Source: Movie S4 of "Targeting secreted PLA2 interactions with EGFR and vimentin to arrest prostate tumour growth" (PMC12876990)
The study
The authors examine how the secreted phospholipase A2 hGIIA acts on human prostate cancer cells, which proteins it meets there, and what cyclic peptides derived from its structure, including one called c2, do to it.

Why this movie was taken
It is the vehicle control for a companion movie of a c2-treated cell. One live human PC-3 prostate cancer cell was incubated for 24 h with purified hGIIA tagged with Alexa Fluor 568 (200 ng/mL, red) plus 0.5% DMSO, then imaged on a confocal microscope with a 63x objective at 37 °C. Only the hGIIA signal is shown; nucleus, cell edge and cytoskeleton are not marked. Single panel. Imaris spot-tracking lines are overlaid, stated to be colour coded by speed (bar: 0 to 1.5 µm/s, violet/blue to red); a second colour bar shows time. One frame every 633 ms, about 3 min 8 s in all. Scale bar 5 µm.

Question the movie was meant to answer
How do the hGIIA-positive spots behave over about three minutes in a vehicle-treated cell, in terms of position, speed and size?

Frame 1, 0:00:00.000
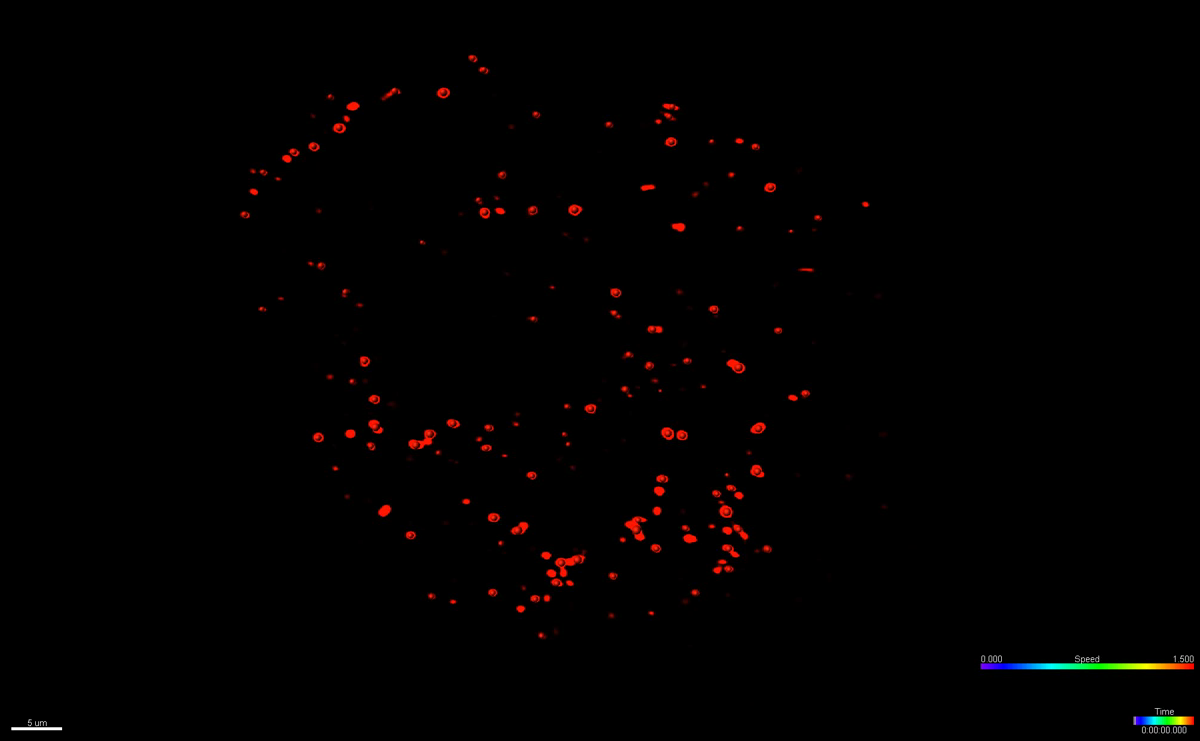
The PC-3 cell has taken up hGIIA from its medium, or holds it at its surface, and after 24 h the enzyme is packed into many discrete spots. hGIIA is a small secreted phospholipase that cleaves membrane phospholipids using calcium. In prostate cancer cells it is reported to enter through caveolae, and its vesicles to bind vimentin filaments, which slows them (PMC13222947). Most of these spots are therefore probably endosomes or lysosomes, although no compartment marker proves it. Such organelles typically make fast runs on microtubules, driven by kinesin and dynein, between pauses or confined jiggling. The movie tests how much of each the hGIIA carriers do with only DMSO present, as the baseline for c2.

At time zero well over a hundred spots are scattered across roughly 60 µm, from faint specks to bodies about 1 µm wide. Some form tight groups in the lower half of the cell, where carriers may be touching, fusing or simply crowded. An arc of spots at one side probably follows the cell margin, and a sparse central area could be the nucleus, but neither is marked. Many larger spots look like rings with a central dot, but the dot is a shaded ball of similar size in large and small spots, and some equally bright spots are solid. It is probably the tracking software's own marker, so it says nothing about a hollow vesicle. One frame says nothing yet about movement.

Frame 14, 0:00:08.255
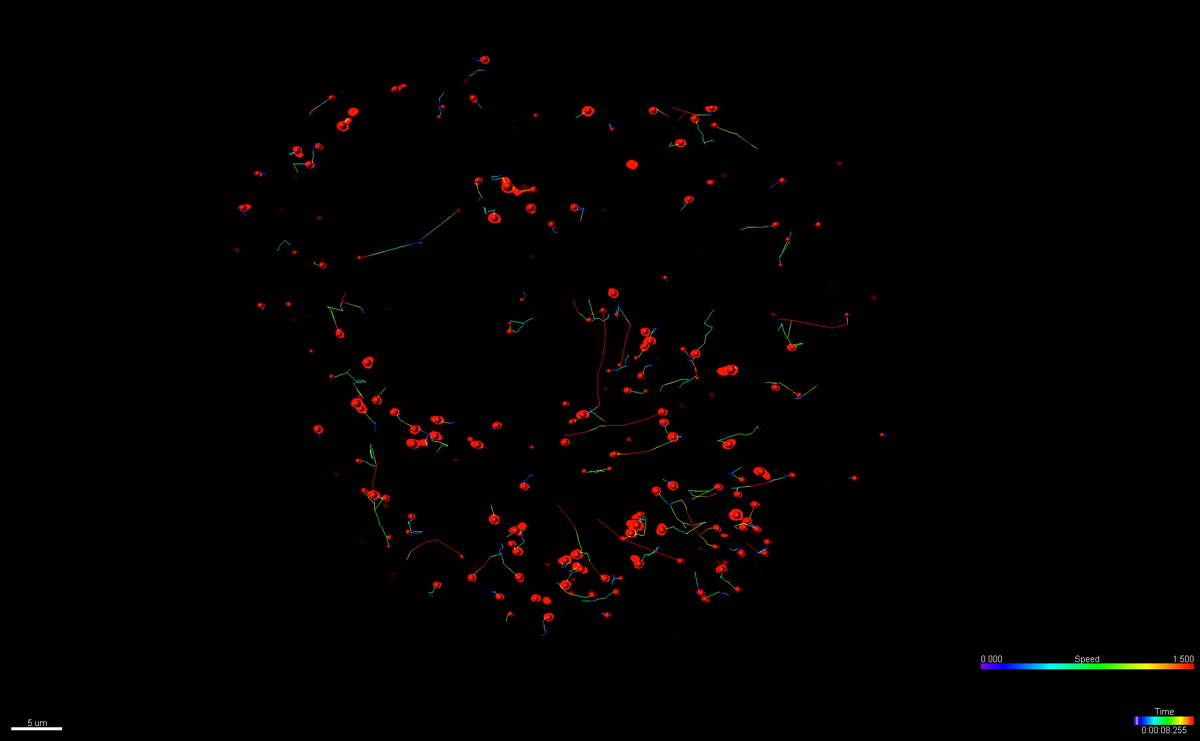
The PC-3 cell is actively hauling some hGIIA carriers while most stay nearly in place. Several mostly small carriers leave tracks of up to about 10 µm, nearly straight or gently curved, at the top of the speed scale. One beside the sparse central area covers roughly 10 µm in 4 to 5 s, about 2 µm/s. That is too fast and directed for diffusion of a vesicle in crowded cytoplasm, so microtubule motors are the likely drive. Two neighbouring carriers run in opposite directions, as expected if both kinesin and dynein work here, though filament polarity is unknown.

Many larger carriers shift by under about 1 µm, on short, bent, slower tracks, probably tethered or between motor runs. The lower groups persist while members rearrange, and an upper group draws together; contact or fusion cannot be told apart. The sparse area stays largely clear, consistent with a nucleus. The angular long track nearby is doubtful, since its spot sat still for several frames before the line jumped.

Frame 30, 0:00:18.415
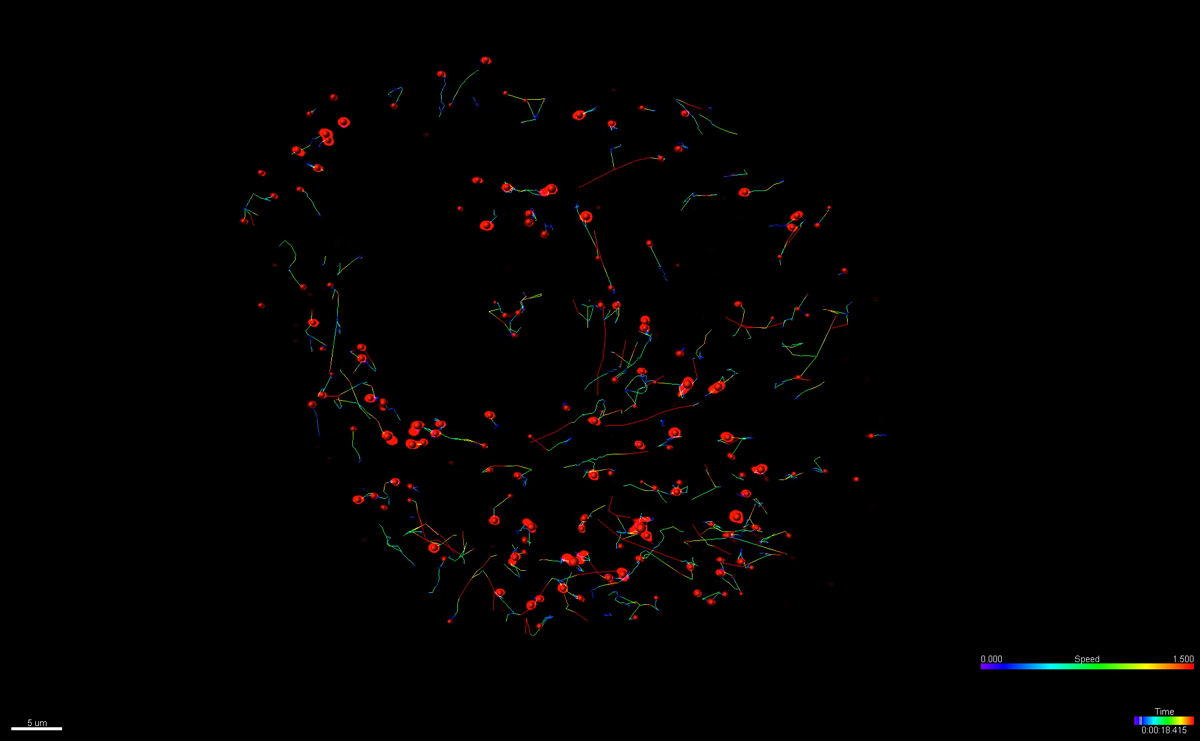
The PC-3 cell keeps hauling a subset of hGIIA carriers, and some routes appear to be shared. New runs follow the margin of the sparse central area, and one track of about 8 µm lines up end to end with an earlier long one. Repeated use of a path suggests stable microtubules curving around a probable nucleus. The denser web of tracks is mostly accumulated history, so it does not show that transport has increased.

Contacts between carriers can be reversible. The upper group I described as drawing together has now opened by about 4 µm, so its members had not all fused. The lower groups still hold together while neighbours come and go, and small carriers within the sparse area wander over only a few micrometres.

One carrier near the upper group looks larger after about 10 s. Fusion is possible, but no partner is clearly seen merging, and movement into focus could do the same.

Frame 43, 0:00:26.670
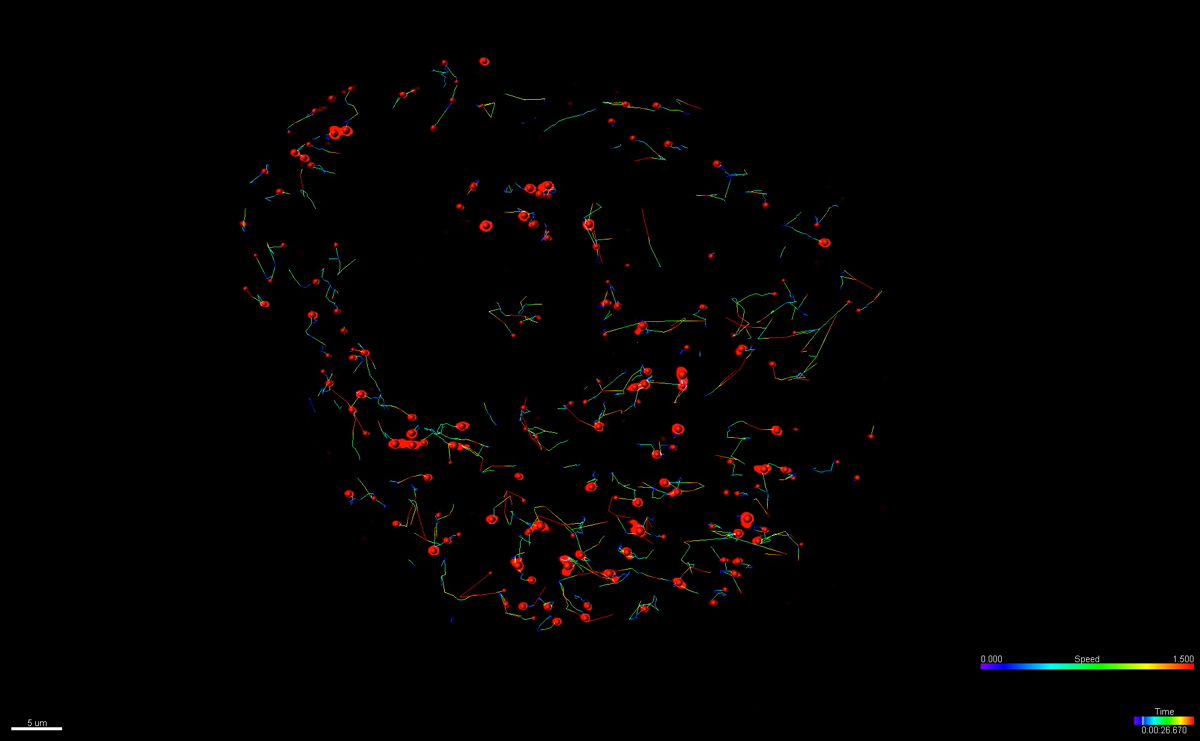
The PC-3 cell can also move larger hGIIA carriers actively. Beside the sparse central area, one leaves a pair that had held together, travels about 5 µm outward in 4 to 5 s (roughly 1 µm/s), then stalls and slips back about 1 µm. A run, stall and small reversal fits a carrier bound to opposing motors or caught on an obstacle, so size alone does not fix a carrier in place. Other large ones, including those just above the sparse area, still shift by less than about 1 µm.

Contacts keep reforming: the upper group that had opened closes again within a few seconds and stays close, and carriers at the lower edge of the sparse area line up in a row. Docking or sharing a filament is possible, but no merger is clear.

I called the track web mostly accumulated history; the earlier long tracks have now vanished, so it shows mainly recent movement. No comparable run has replaced the two aligned ones, so a shared route gains no further support.

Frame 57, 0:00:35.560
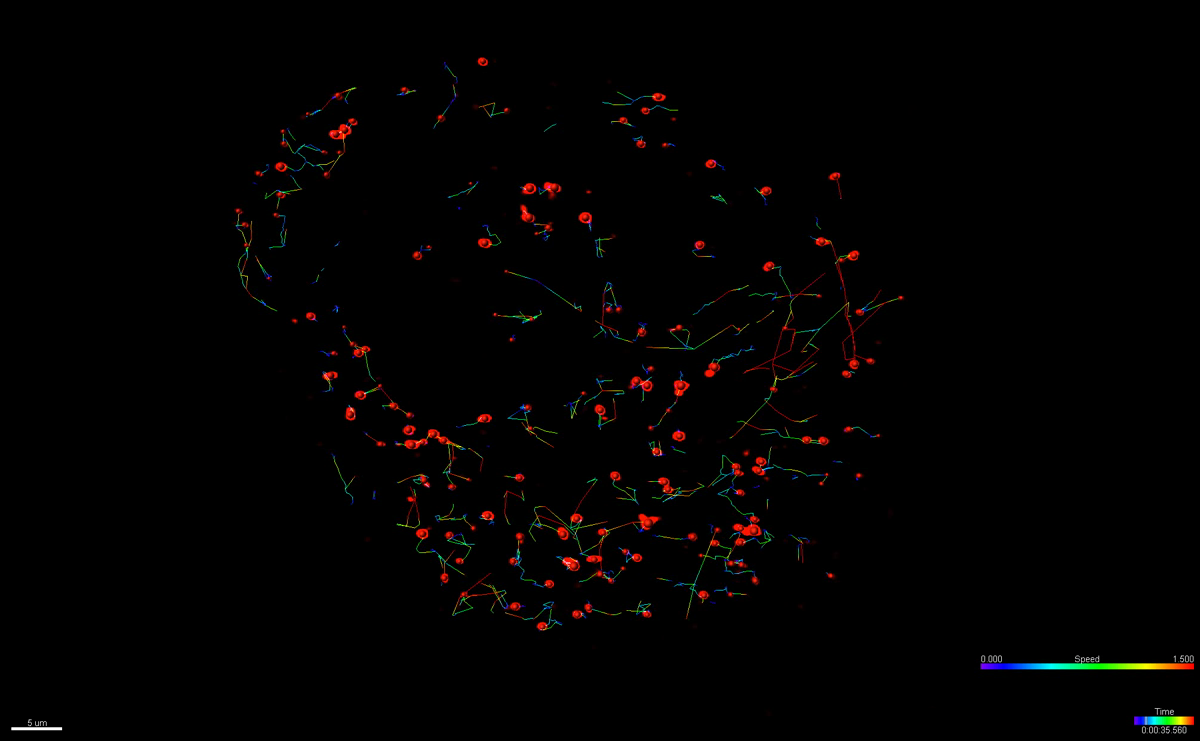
The PC-3 cell reverses the direction of at least one larger hGIIA carrier. What appears to be the carrier that ran outward, stalled and slipped back now returns about 3 µm toward its starting pair over roughly 9 s (about 0.4 µm/s), with a second spot beside it. This supports opposing motors on one carrier over a fixed obstacle, although passive drag is not excluded.

Within the sparse area, a small carrier that had jittered in one place moves about 3 µm in roughly 2.5 s. If a nucleus lies there, the carrier probably passes above or below it. The gently curved line of about 8 µm nearby is not a crossing: it appears in a single step, joining two faint spots on opposite sides of a third, and the spot at its near end then hardly moves, so the tracker probably linked different carriers.

The row at the sparse area's lower edge spreads apart, so its members had not all fused. The upper group stays together.

Along the outer flank, tracks up to about 12 µm long now reach the top of the speed scale. Some long segments appeared within about 1 s, so the tracker may have linked different carriers; they are weak evidence for faster transport.

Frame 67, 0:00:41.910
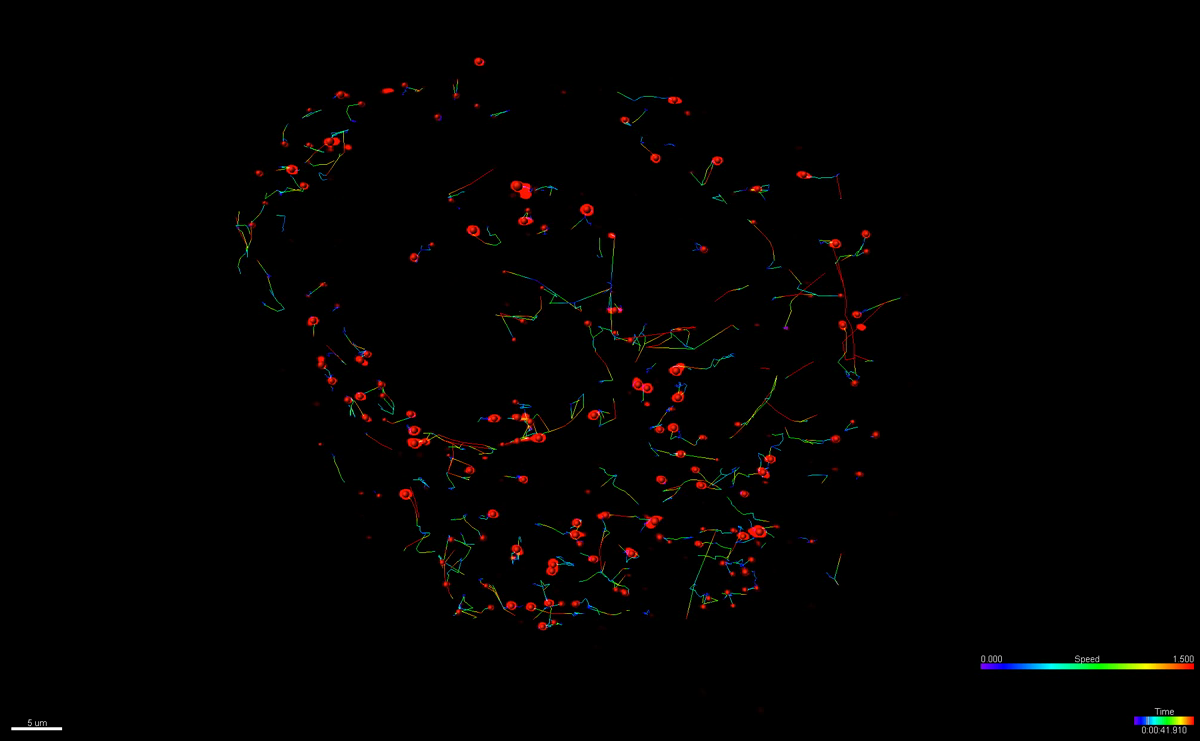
The PC-3 cell brings hGIIA carriers together from opposite directions at the lower edge of the sparse central area. At least one leaves the group at the left end of this edge and moves along it at roughly 1-2 µm/s. Its track and a near-parallel one reach about 8-10 µm, while a larger carrier appears to come about 5 µm the other way, and a new cluster forms between them. My earlier statement that a shared route gained no further support no longer holds: this edge probably offers a curved microtubule path used in both directions, though no filament is labelled. No merger is clear.

The larger carrier that had turned back covers another 3 µm or so at about 0.5 µm/s, ending close to its starting neighbours, which strengthens the case for bidirectional motor transport. Two members of the upper group close a gap of about 2 µm until they touch.

A new straight track of about 7 µm above the sparse area's right flank appears almost at once, then its end spot stays still, so false linking is likely.

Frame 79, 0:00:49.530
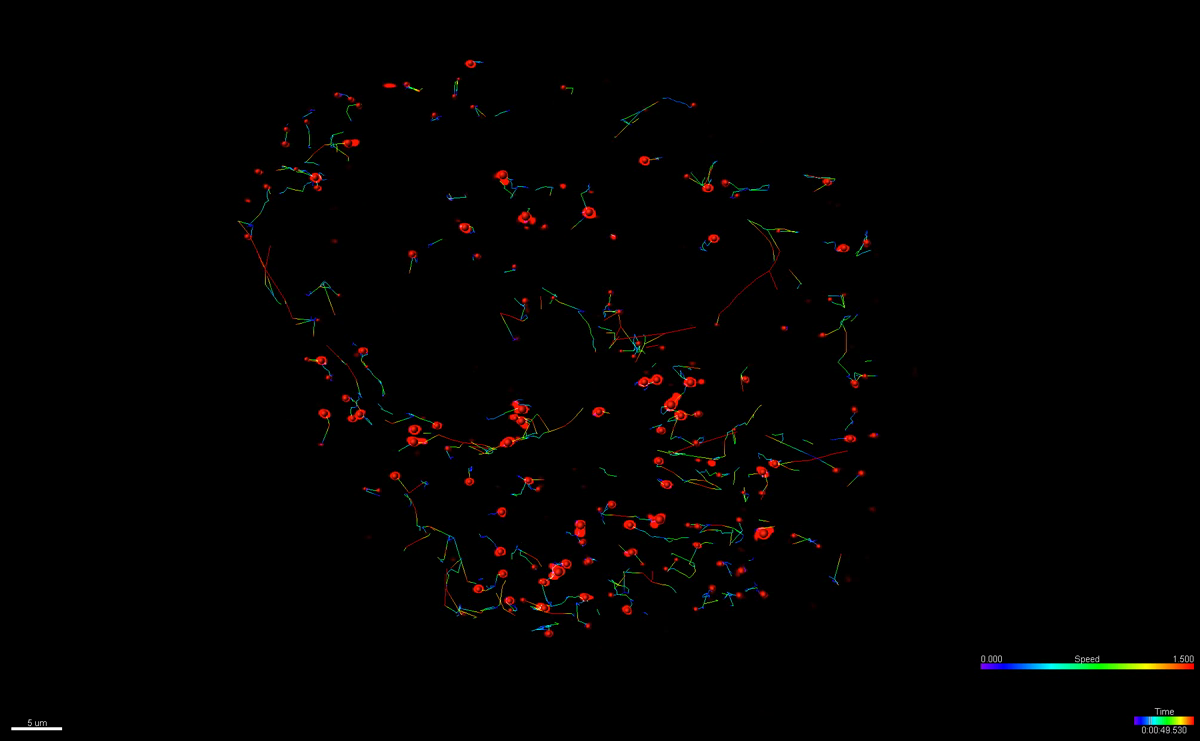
The PC-3 cell sends another hGIIA carrier on a sustained run, this time inward from the outer flank on the side where the long tracks were doubtful. The small carrier descends the flank, bends toward the cell interior and covers about 7 µm in roughly 4 s, near 2 µm/s. Unlike those tracks, its successive positions can be followed, so a motor run on microtubules is likely; if the minus ends lie centrally, dynein would drive it, but no filament is marked. The bend could mark a switch of microtubule, although a side branch in the track leaves a linking error possible.

Larger carriers mostly gather locally. Beside the sparse area, two close a gap of nearly 3 µm within about 2 s and stay touching, and a lower group tightens. The upper group, in contrast, opens again by about 3 µm, so touching still does not mean fusion.

The vertical track I doubted has vanished while its end spot stayed put, supporting a false link.

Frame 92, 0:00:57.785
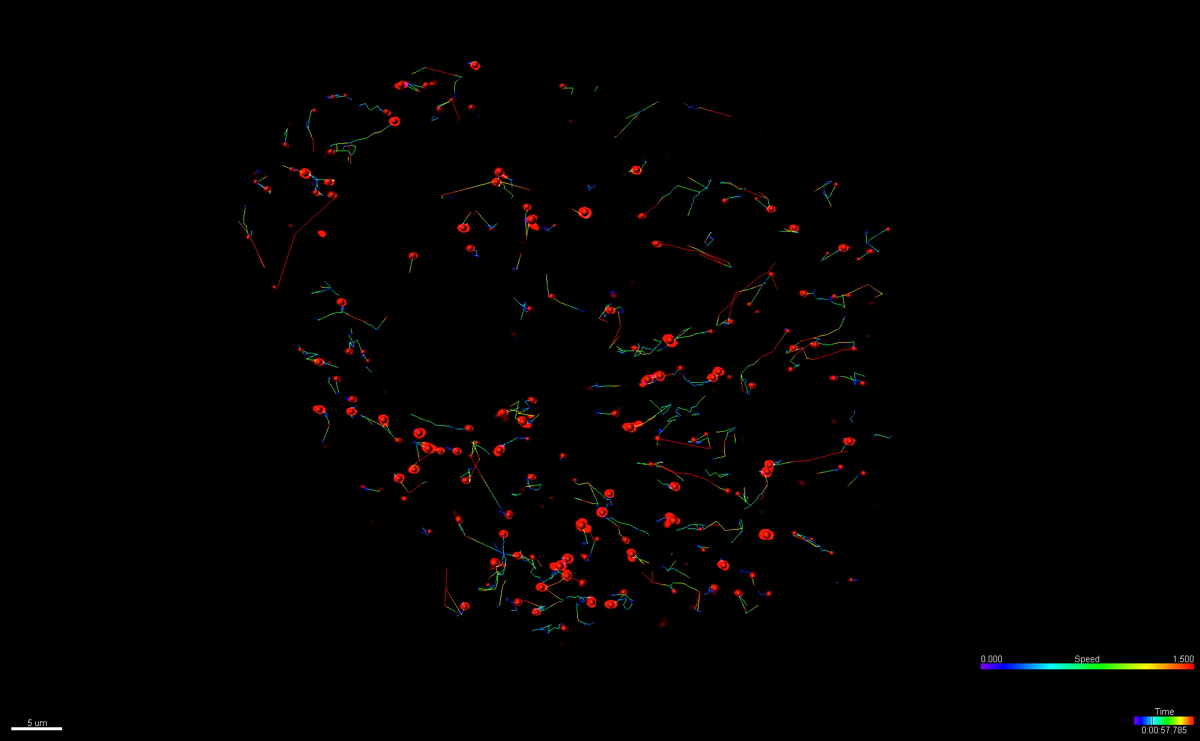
The PC-3 cell breaks up a group of larger hGIIA carriers beside the sparse central area while it launches two of its fastest runs so far. In the group, probably including the two that had just come into contact, some members move about 3-4 µm toward the sparse area while another goes about 3 µm outward, and then both slow. Opposite departures from one spot argue against bulk cytoplasmic flow and fit independent motor pulls on microtubules, with the contact being docking or crowding more than fusion.

Below that group, a carrier that had been parked for about 4 s is released outward and covers about 9 µm in 4-5 s, near 2 µm/s. Above the right flank, a small carrier starts inward and covers about 7-8 µm in 4 s at a similar speed. Both can be followed step by step, so these are motor-driven runs in opposite directions and not false links.

Near the upper margin, another large carrier makes a curved run of about 4 µm in 5-6 s before it slows, so size does not prevent transport.

At the left end of the sparse area's lower edge, carriers line up again, while the cluster farther along thins. A large carrier at the edge's other end holds still for about 7 s, then its signal drops sharply; leaving focus is likelier than loss of hGIIA.

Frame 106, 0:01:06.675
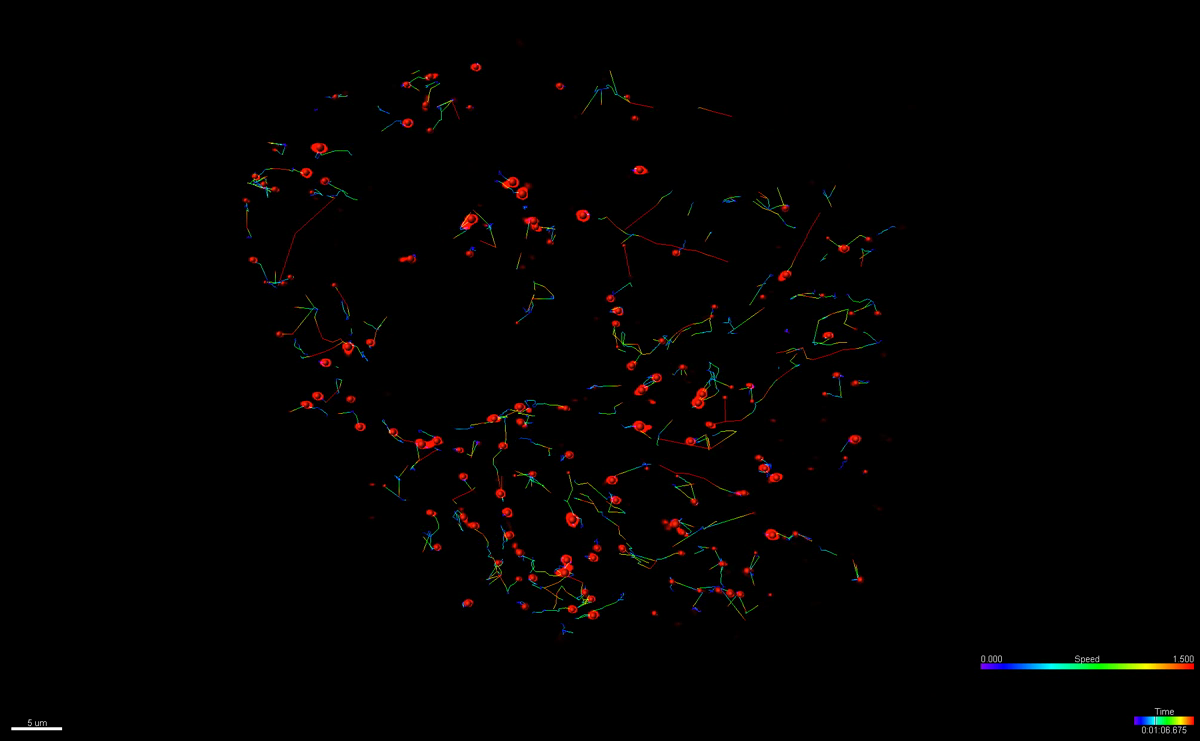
The PC-3 cell appears to use a second shared path, running from the lower edge of the sparse central area out toward the lower groups, and sends carriers outward along it. One large carrier leaves the edge, covers nearly 5 µm in about 5 s and stops against two neighbours that themselves stay within about 1 µm. In the last 2 s a second carrier leaves the edge and follows for about 2 µm, so several carriers now form a file about 10 µm long. One following another fits a shared microtubule or bundle, with kinesin as the drive if plus ends lie outward; chance alignment remains possible.

On the outer flank, an elongated, larger carrier runs inward about 4.5 µm in 2.5 s (about 1.8 µm/s), then pauses. It can be followed throughout, so a large cargo can move as fast as the fastest small ones. Above the right flank, the small carrier that had run inward pauses for about 4 s, goes on about 3 µm and ends against a large, nearly stationary carrier, as in docking.

Beside the right flank, two larger carriers stay in contact for nearly 9 s and shift together by about 2-3 µm while pivoting. That is longer-lasting than most earlier contacts and suggests docking or a common anchor. They remain two bodies, so fusion is unsupported.

